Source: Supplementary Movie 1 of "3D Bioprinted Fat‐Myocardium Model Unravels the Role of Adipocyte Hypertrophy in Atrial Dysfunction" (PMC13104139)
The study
The authors bioprint human fat cells and human iPSC-derived atrial heart muscle cells (a-iCMs) together in a GelMA-collagen gel, to study how enlarged, obese-like fat cells affect atrial muscle. The a-iCMs are printed as a core inside a ring of fat cells.

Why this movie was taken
It records spontaneous beating at day 5 of coculture. Three panels, left to right: 3D a-iCM (heart cells alone), 3D Adi a-iCM (with lean, vehicle-treated fat cells) and 3D OAdi a-iCM (with fat cells enlarged beforehand by palmitate). Label-free bright-field, recorded in real time for 20 s; no clock is printed, and whether playback is real time is unsure. Scale bars 50 µm. A red overlay appears in the last frame but not the first; the caption does not explain it. It may be the computed motion vectors the authors use to map beating, not a fluorescent marker.

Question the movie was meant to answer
How does spontaneous beating compare between the three constructs, in speed, rate and the area that moves?

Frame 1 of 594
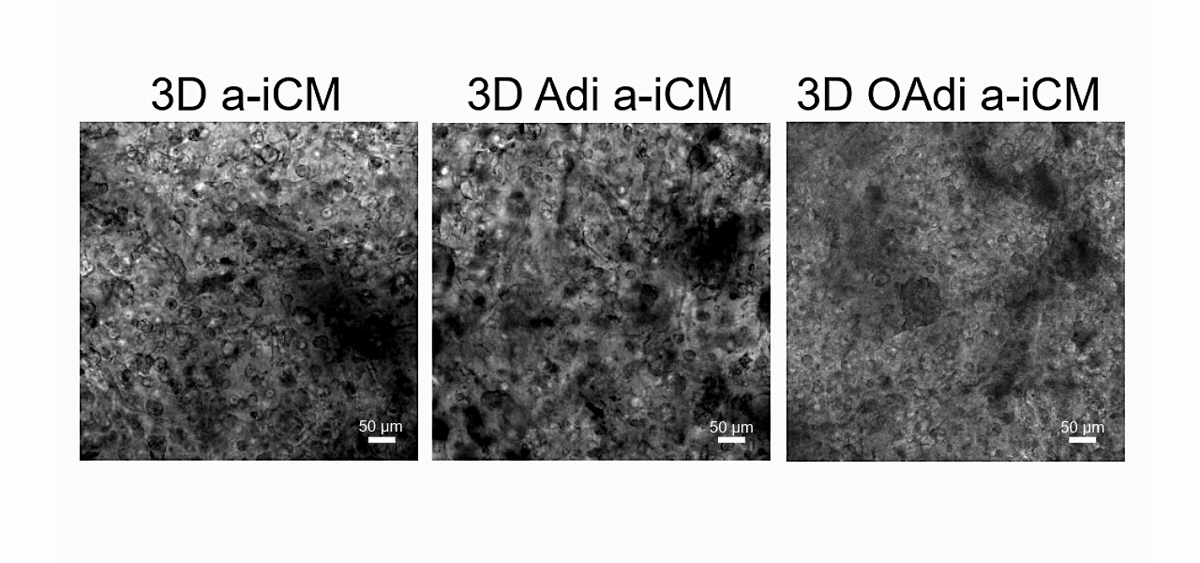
These constructs are small pieces of engineered atrial muscle, in which human iPSC-derived atrial cardiomyocytes sit in a soft GelMA-collagen gel, alone or ringed by fat cells. Atrial iPSC cardiomyocytes generally pace themselves: membrane and calcium-cycling currents drive each cell to threshold, calcium entry triggers release from the sarcoplasmic reticulum, and sarcomeres shorten until calcium is pumped away. Gap junctions pass the impulse between touching cells, so the area that moves reflects coupling as well as contractility, and also how far the gel transmits pull. Fat cells can act without contact, through fatty acids, adipokines and inflammatory signals. The comparison asks whether palmitate-enlarged fat cells alter rate, speed or extent of beating in ways lean ones do not.

At day 5 all three gels hold many cells. Most in the heart-cell-only and lean-fat constructs still look rounded, with a few elongated profiles in the latter, so the muscle is probably an immature network rather than aligned fibres. The enlarged-fat construct looks more finely and densely packed, with one compact aggregate about 75 µm across, though focal depth may differ. No large lipid-filled cell is unmistakable, so these views probably show the muscle core. One still cannot reveal whether any cell is contracting or resting.

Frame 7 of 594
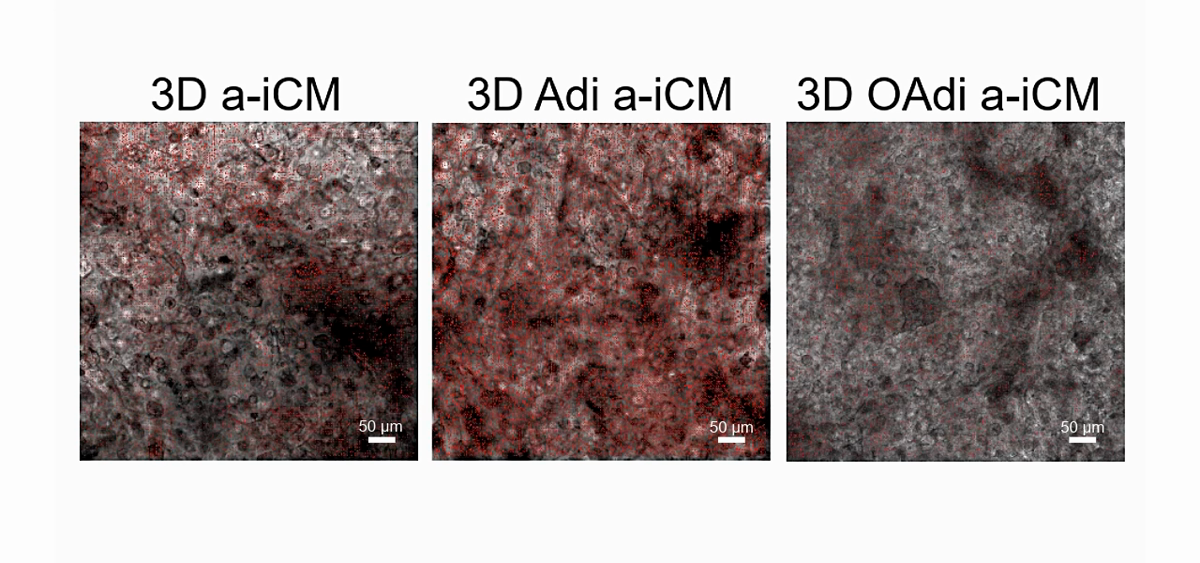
The heart-cell-only muscle is probably relaxing here while the lean-fat muscle shortens. If playback is real time, this takes about 0.2 s, with a new image every 0.1 s. The heart-cell-only tissue slides about 2 µm on average and almost stops, whereas the lean-fat tissue moves about 4 µm from where it began. Cells keep their shapes and neighbours, as expected when many small contractions carry rounded cells along with the soft gel.

The overlay, absent at first, is probably the computed motion map, which needs an earlier image to compare with, so its appearance does not mark the onset of beating. It shrinks from about 90% to two-thirds of the heart-cell-only field and stays above 90% in the lean-fat one.

The enlarged-fat tissue stays within about 0.3 µm of its place, with sparse marks over a third of its field. It may simply be between beats rather than weaker. Its marks lack a shared direction, so many are probably tracking noise. Repeated rises and falls would be needed to establish beating.

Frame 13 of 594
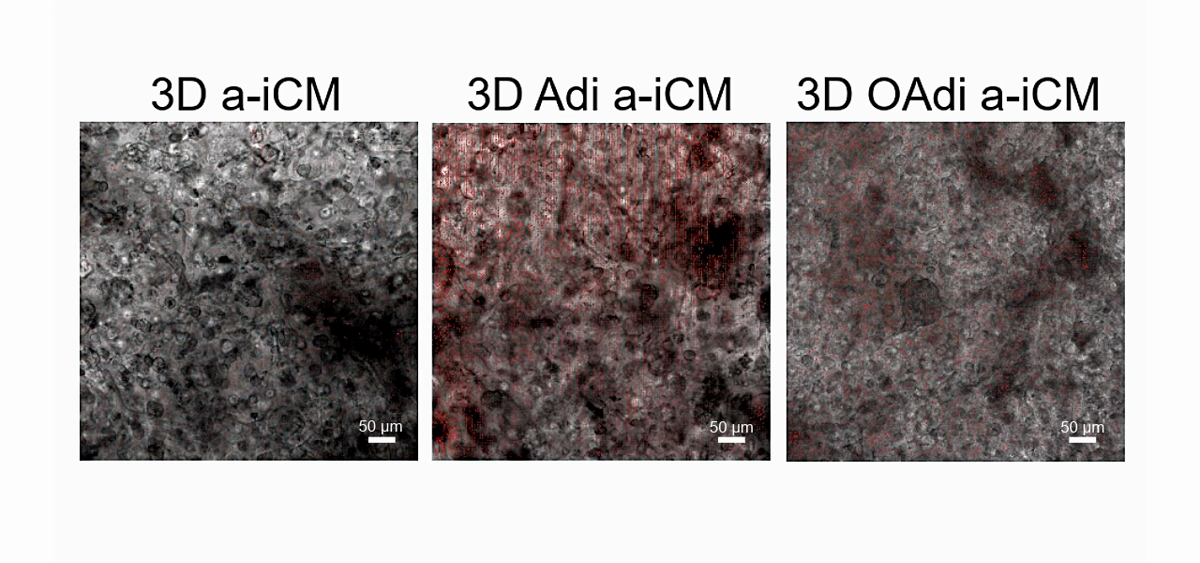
The heart-cell-only muscle is at rest between beats: its motion marks have almost vanished and the tissue holds the position it has just returned to. The earlier marks there were therefore mostly tissue movement, since steady tracking noise would have persisted.

The lean-fat muscle relaxes. From a shift of about 4 µm, its cells come back to within about 0.2 µm of where they started, completing one beat, out and back, in about 0.4 s if playback is real time. Marks thin across the lower half first and persist in the upper half and along the left edge, so regions finish at different times. The last upper marks line up in columns along the axis on which the tissue returns. The upper half had moved nearly twice as far as the lower, largely along this one axis, so some of the movement is probably gel being carried by contraction elsewhere rather than cells shortening on the spot.

The enlarged-fat construct stays in place under faint marks, consistent with rest. Each construct paces itself, so one moment cannot rank their strength or rate.

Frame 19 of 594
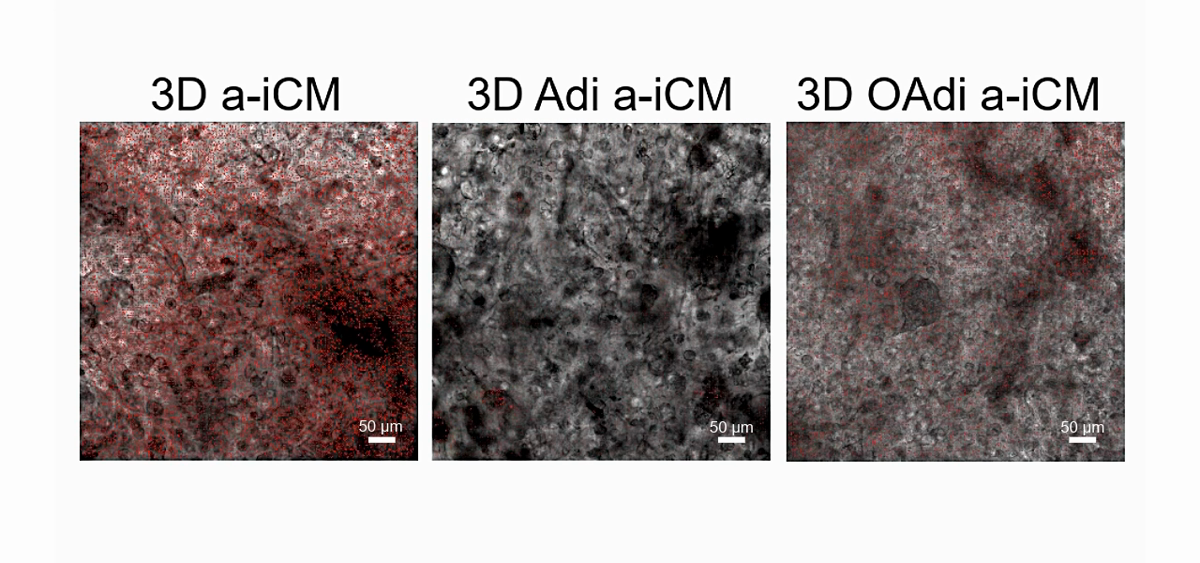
The heart-cell-only muscle begins another beat almost all at once. A few marked spots near its upper edge give way to marks across nearly the whole field, and the tissue reaches a shift of about 2 µm, all within 0.1 s if playback is real time. In paced iPSC cardiomyocyte sheets, excitation travels at about 0.2 m/s (PMC7511828), which would cross this 0.6 mm field in about 3 ms. Coupled cells should therefore seem to start together here, though a contracting region could also drag passive neighbours through the gel. The early spots are too sparsely sampled to call a pacemaker site.

The tissue leaves the position it held during the pause, so the pause was rest between beats and this movement is the next shortening.

The lean-fat muscle is at rest, with only small patches still marked, so its marks also report mostly real movement. The enlarged-fat tissue stays within about 0.3 µm of its place under faint, scattered marks. That fits tracking noise, or rest between slower beats.

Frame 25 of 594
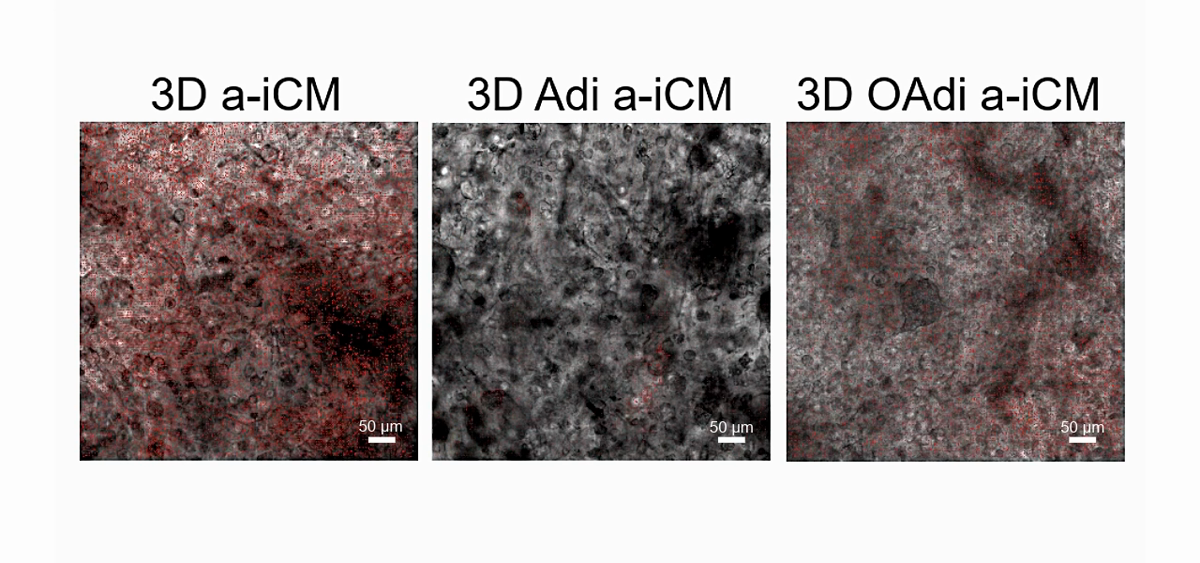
The heart-cell-only muscle passes from peak shortening into relaxation. Its cells hold a shift of about 2 µm as the motion marks thin midway, most clearly over the lower-left cells, then come back to within about 0.4 µm of rest as the marks thicken again. A twitch has two fast phases, separated by a slow turning point when calcium removal overtakes release and sarcomeres begin to lengthen, and this dip is that mechanical turning point. Calcium itself is not recorded. One dense spell of marks with a dip is therefore one beat, not two.

The lean-fat muscle stays at rest for about 0.2 s if playback is real time, apart from a new patch of marks about 150 µm long among the lower cells. It could be local twitching or the start of another beat, but has not spread.

The enlarged-fat muscle gains marks along its upper edge, then toward its lower right, while the tissue as a whole has hardly moved. This may be weak regional motion or the first sign of a beat.

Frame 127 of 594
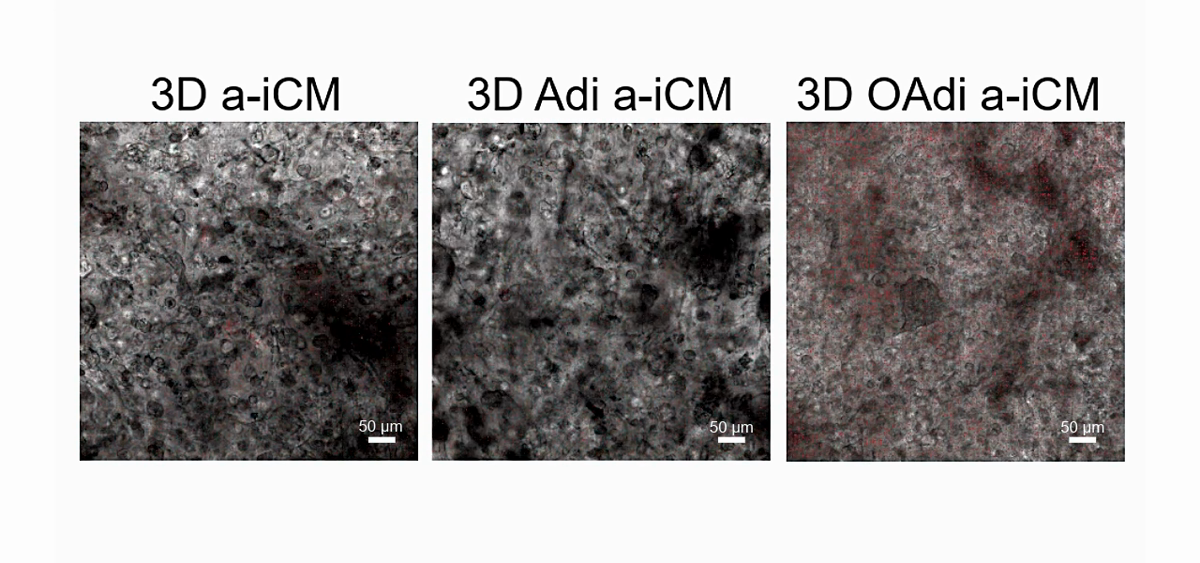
The muscle in the heart-cell-only and lean-fat constructs is still beating on its own rhythms, field-wide, with each patch of tissue returning to the same resting place. In the heart-cell-only muscle one beat fades, quiet lasts about 0.3 s if playback is real time, and nearly the whole field shifts by about 1.5 µm and returns. A small area near the upper edge again moves just ahead of the rest, so an early-activating site there is possible, though sampling could mislead.

The lean-fat muscle goes from rest to a shift of nearly 4 µm and back within about 0.4 s, as expected if coupled cells fire together. A small patch at its bottom edge moves just before this beat, and the longer lower patch reappears as it ends. Such patches are probably cells or gel out of step with the rest, not new beats.

The enlarged-fat muscle is finishing a beat. Its tissue, shifted by about 1 µm with marks dense to the right and below, goes back to its resting place over about 0.4 s. A return this complete is not drift or constant noise; it is a small, slow beat.

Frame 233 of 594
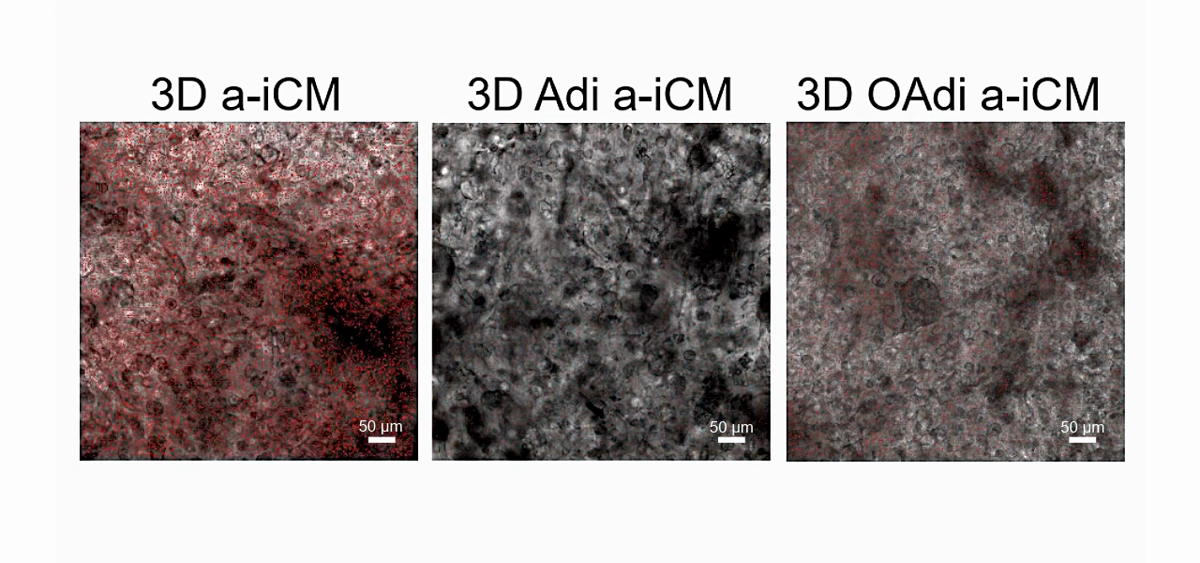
The heart-cell-only and lean-fat muscles keep up their field-wide beating, with no lasting change in cell layout. In the heart-cell-only muscle, a spot near the upper edge again precedes broad motion, and the next beat comes about 0.6 s later if playback is real time. Each bout carries the tissue out and back once, so this is roughly 100 beats per minute.

The lean-fat muscle first shifts sideways by about 1.4 µm, its marks forming short streaks along that direction, then swings about 4 µm along another axis and returns, all within about 0.4 s. The change of direction suggests that different regions pull in sequence.

In the enlarged-fat muscle, motion thickens above, then toward the right and lower region, then the centre, as the tissue shifts by about 1 µm and returns. It is one weak, staggered beat. The steps take about 0.1 s each over a few hundred micrometres, far slower than the 0.2 m/s conduction measured in iPSC muscle sheets (PMC7511828). Weak coupling, several separate starting sites or slow pull through the gel could cause this, but none is shown.

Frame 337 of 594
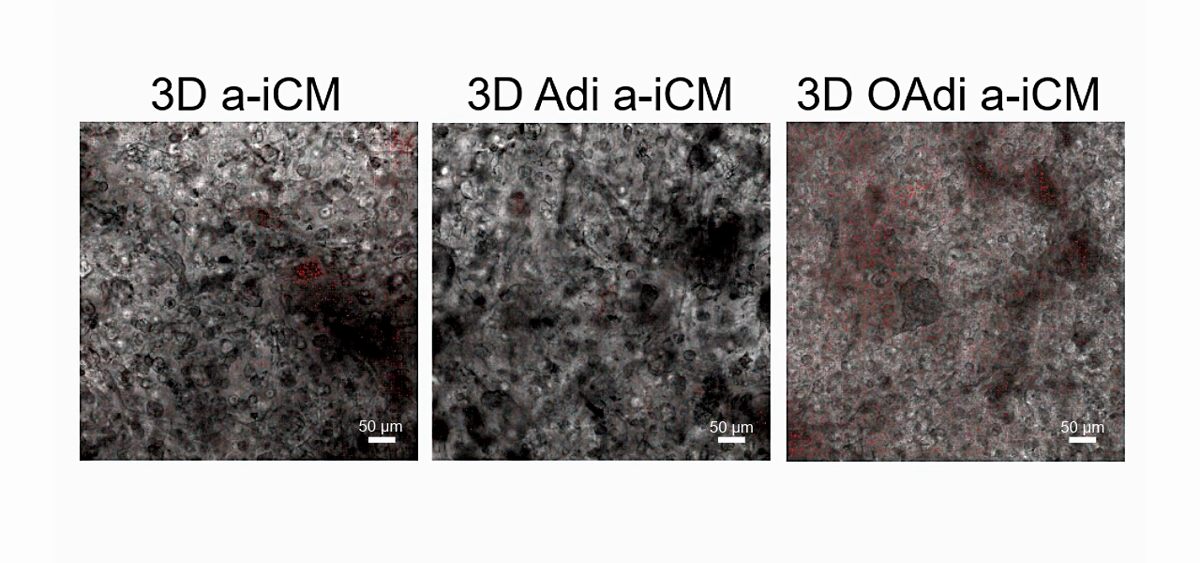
The heart-cell-only and lean-fat muscles keep beating without visible rundown, their cells still in place. In the heart-cell-only muscle, two beats peak about 0.6 s apart if playback is real time, matching the earlier spacing. Small patches, including one roughly 50 µm across beside the dark area, outlast both, and the second starts around the dark area and below with no leading upper spot. This weakens the idea of an early-activating site near the upper edge; such patches are more likely late-relaxing or loosely coupled clusters.

The lean-fat muscle starts moving in its lower half, shifting by 1 to 2 µm, then within about 0.1 s the whole field swings the opposite way by about 4 µm, and it is back at rest about 0.4 s after the start. Lower cells pulling first, before the rest contract or are dragged, would explain the reversal. At this distance ordinary conduction would be too fast to see.

The enlarged-fat muscle makes one small beat. Marks strengthen around the centre and right as the tissue shifts by about 1 µm, and the later marks around the aggregate and upper left are its return to rest.

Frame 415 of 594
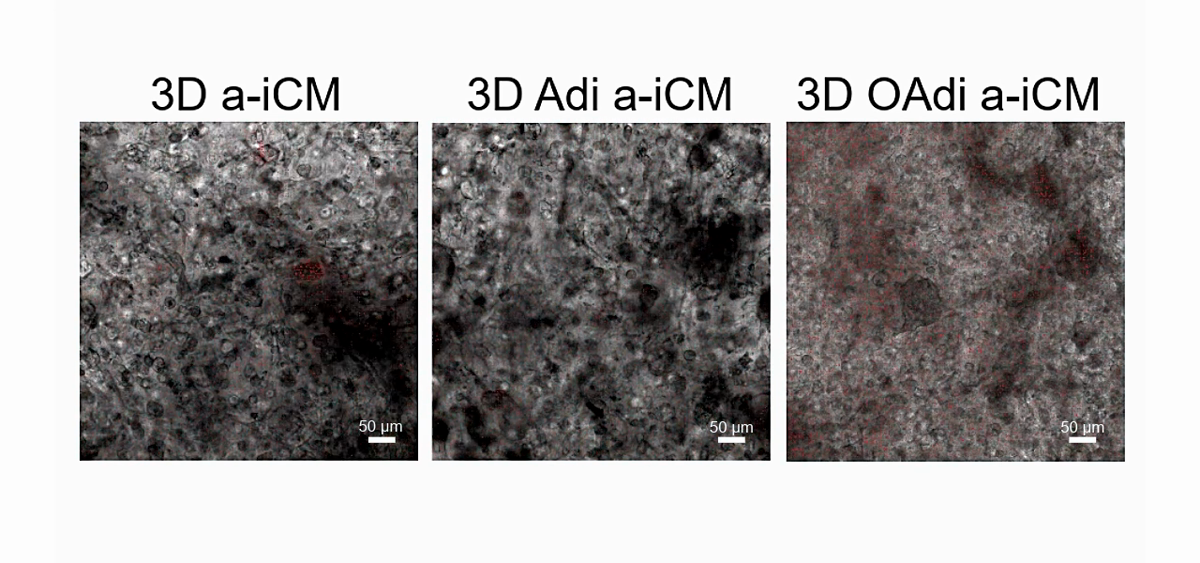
The heart-cell-only and lean-fat muscles are still beating across their fields with no rundown, and each repeats local details of its earlier beats. In the heart-cell-only muscle, two beats are separated by about 0.3 s of near stillness if playback is real time. The same patch beside the dark area moves after the second, so it is probably a persistent late-relaxing or loosely coupled cluster.

The lean-fat muscle again starts more strongly in its lower half, then moves throughout by about 4 µm and returns within about 0.5 s. A lower-left patch about 50 µm long outlasts the beat. This fits a stable activation order and a late-moving cluster, although uneven gel stiffness could also shape both.

The enlarged-fat muscle shows marks at its upper edge and lower right, and within about 0.1 s they cover most of the field as the tissue shifts by about 1 µm. It is back at rest about 0.3 s later, the last marks lingering around the aggregate. Upper tissue leads again, but most of the field then moves together, so the beat is weak and partly coordinated.

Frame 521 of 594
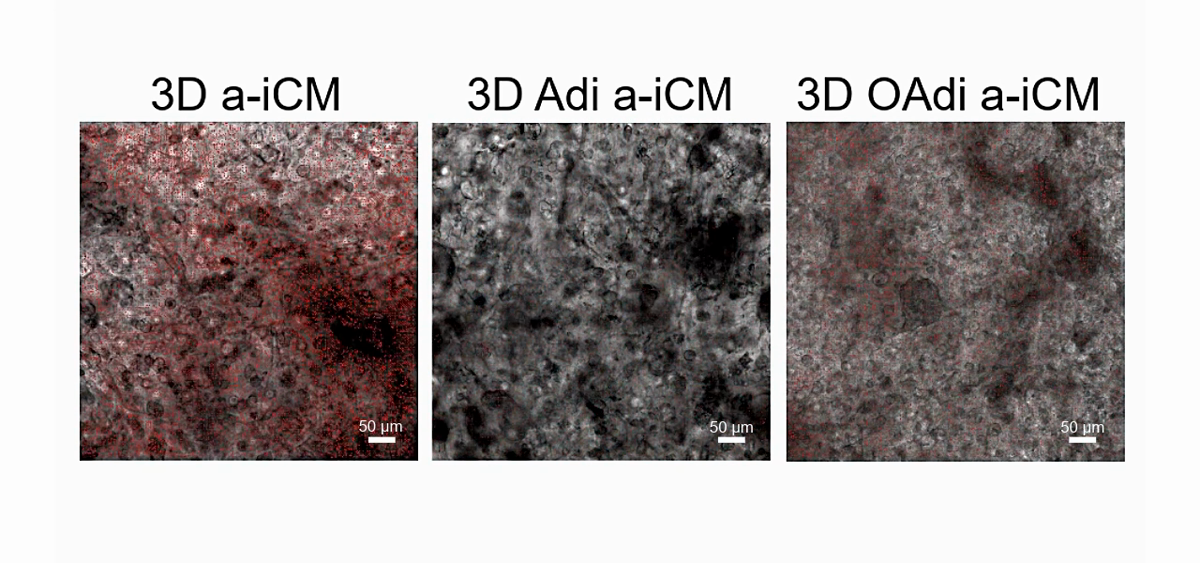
The heart-cell-only and lean-fat muscles still beat across their fields, and the cells keep their places, so many cycles have caused no visible remodelling or rundown. In the heart-cell-only muscle, two beats peak about 0.6 s apart if playback is real time. Both strengthen first in the lower region and around the dark area, and in the first the upper cells stop last. The lag is about 0.1 s, much longer than the few milliseconds ordinary conduction would need, so pull passing through the gel or weakly coupled cells is more likely than a normal travelling impulse. A small upper spot moves before the first beat.

The lean-fat muscle shows two small patches moving at its left, then a beat of nearly 4 µm lasting about 0.4 s. The familiar lower-left patch again outlasts it. Its last marks form columns along the axis of the tissue's return, so aligned marks probably show the direction of small movements, whichever end of the beat they fall in.

The enlarged-fat muscle makes a beat of about 1 µm, strengthening around the aggregate and centre and returning to rest over about 0.3 s. It is again limited and only partly coordinated, with its cause unresolved.

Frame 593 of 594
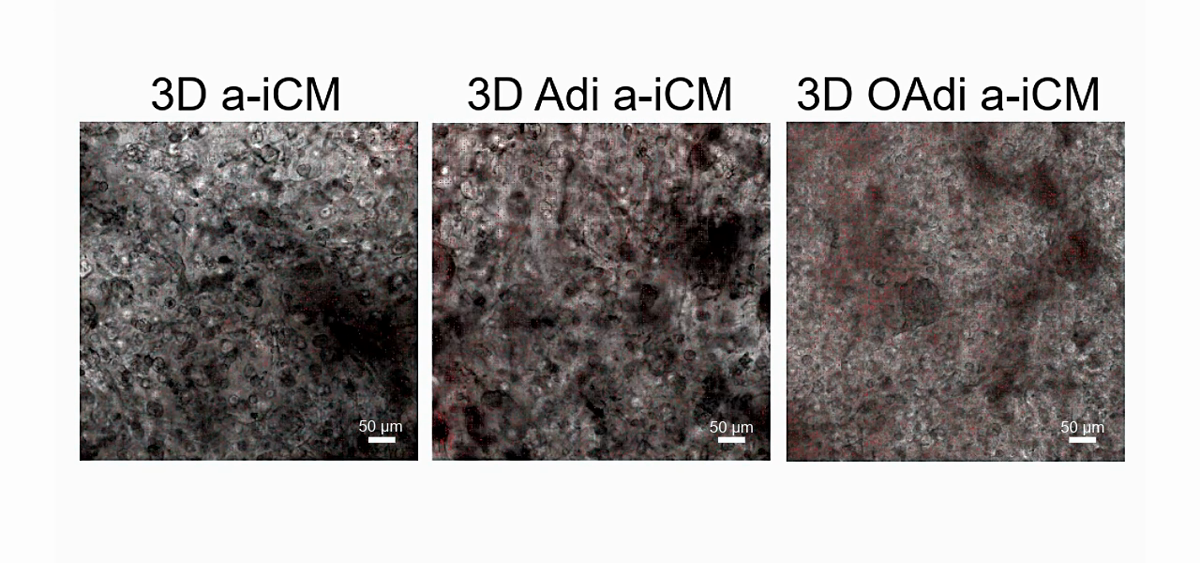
The heart-cell-only and lean-fat muscles beat across their fields to the end, their cells still in place. The heart-cell-only muscle stops, stays quiet for about 0.3 s if playback is real time, then moves strongly around the dark area and broadly for about 0.3 s, shifting by about 1.5 µm and returning; an upper patch stops last. The lean-fat muscle's beat carries the tissue about 4 µm and back in about 0.4 s, ending roughly 0.9 s after the previous one, so about 70 beats per minute. Its familiar lower-left patch now moves before the beat, so calling it simply late-moving was too narrow; it is probably a loosely coupled cluster.

In the enlarged-fat muscle, motion passes from the upper region to the lower right, then most of the field, lingering at the aggregate, while the tissue shifts by only about 1 µm. The same order has appeared in earlier beats. This favours a weaker beat that spreads in steps, perhaps from poor coupling or calcium handling. The movement can be ranked in these three fields, but one field each cannot establish the cause.

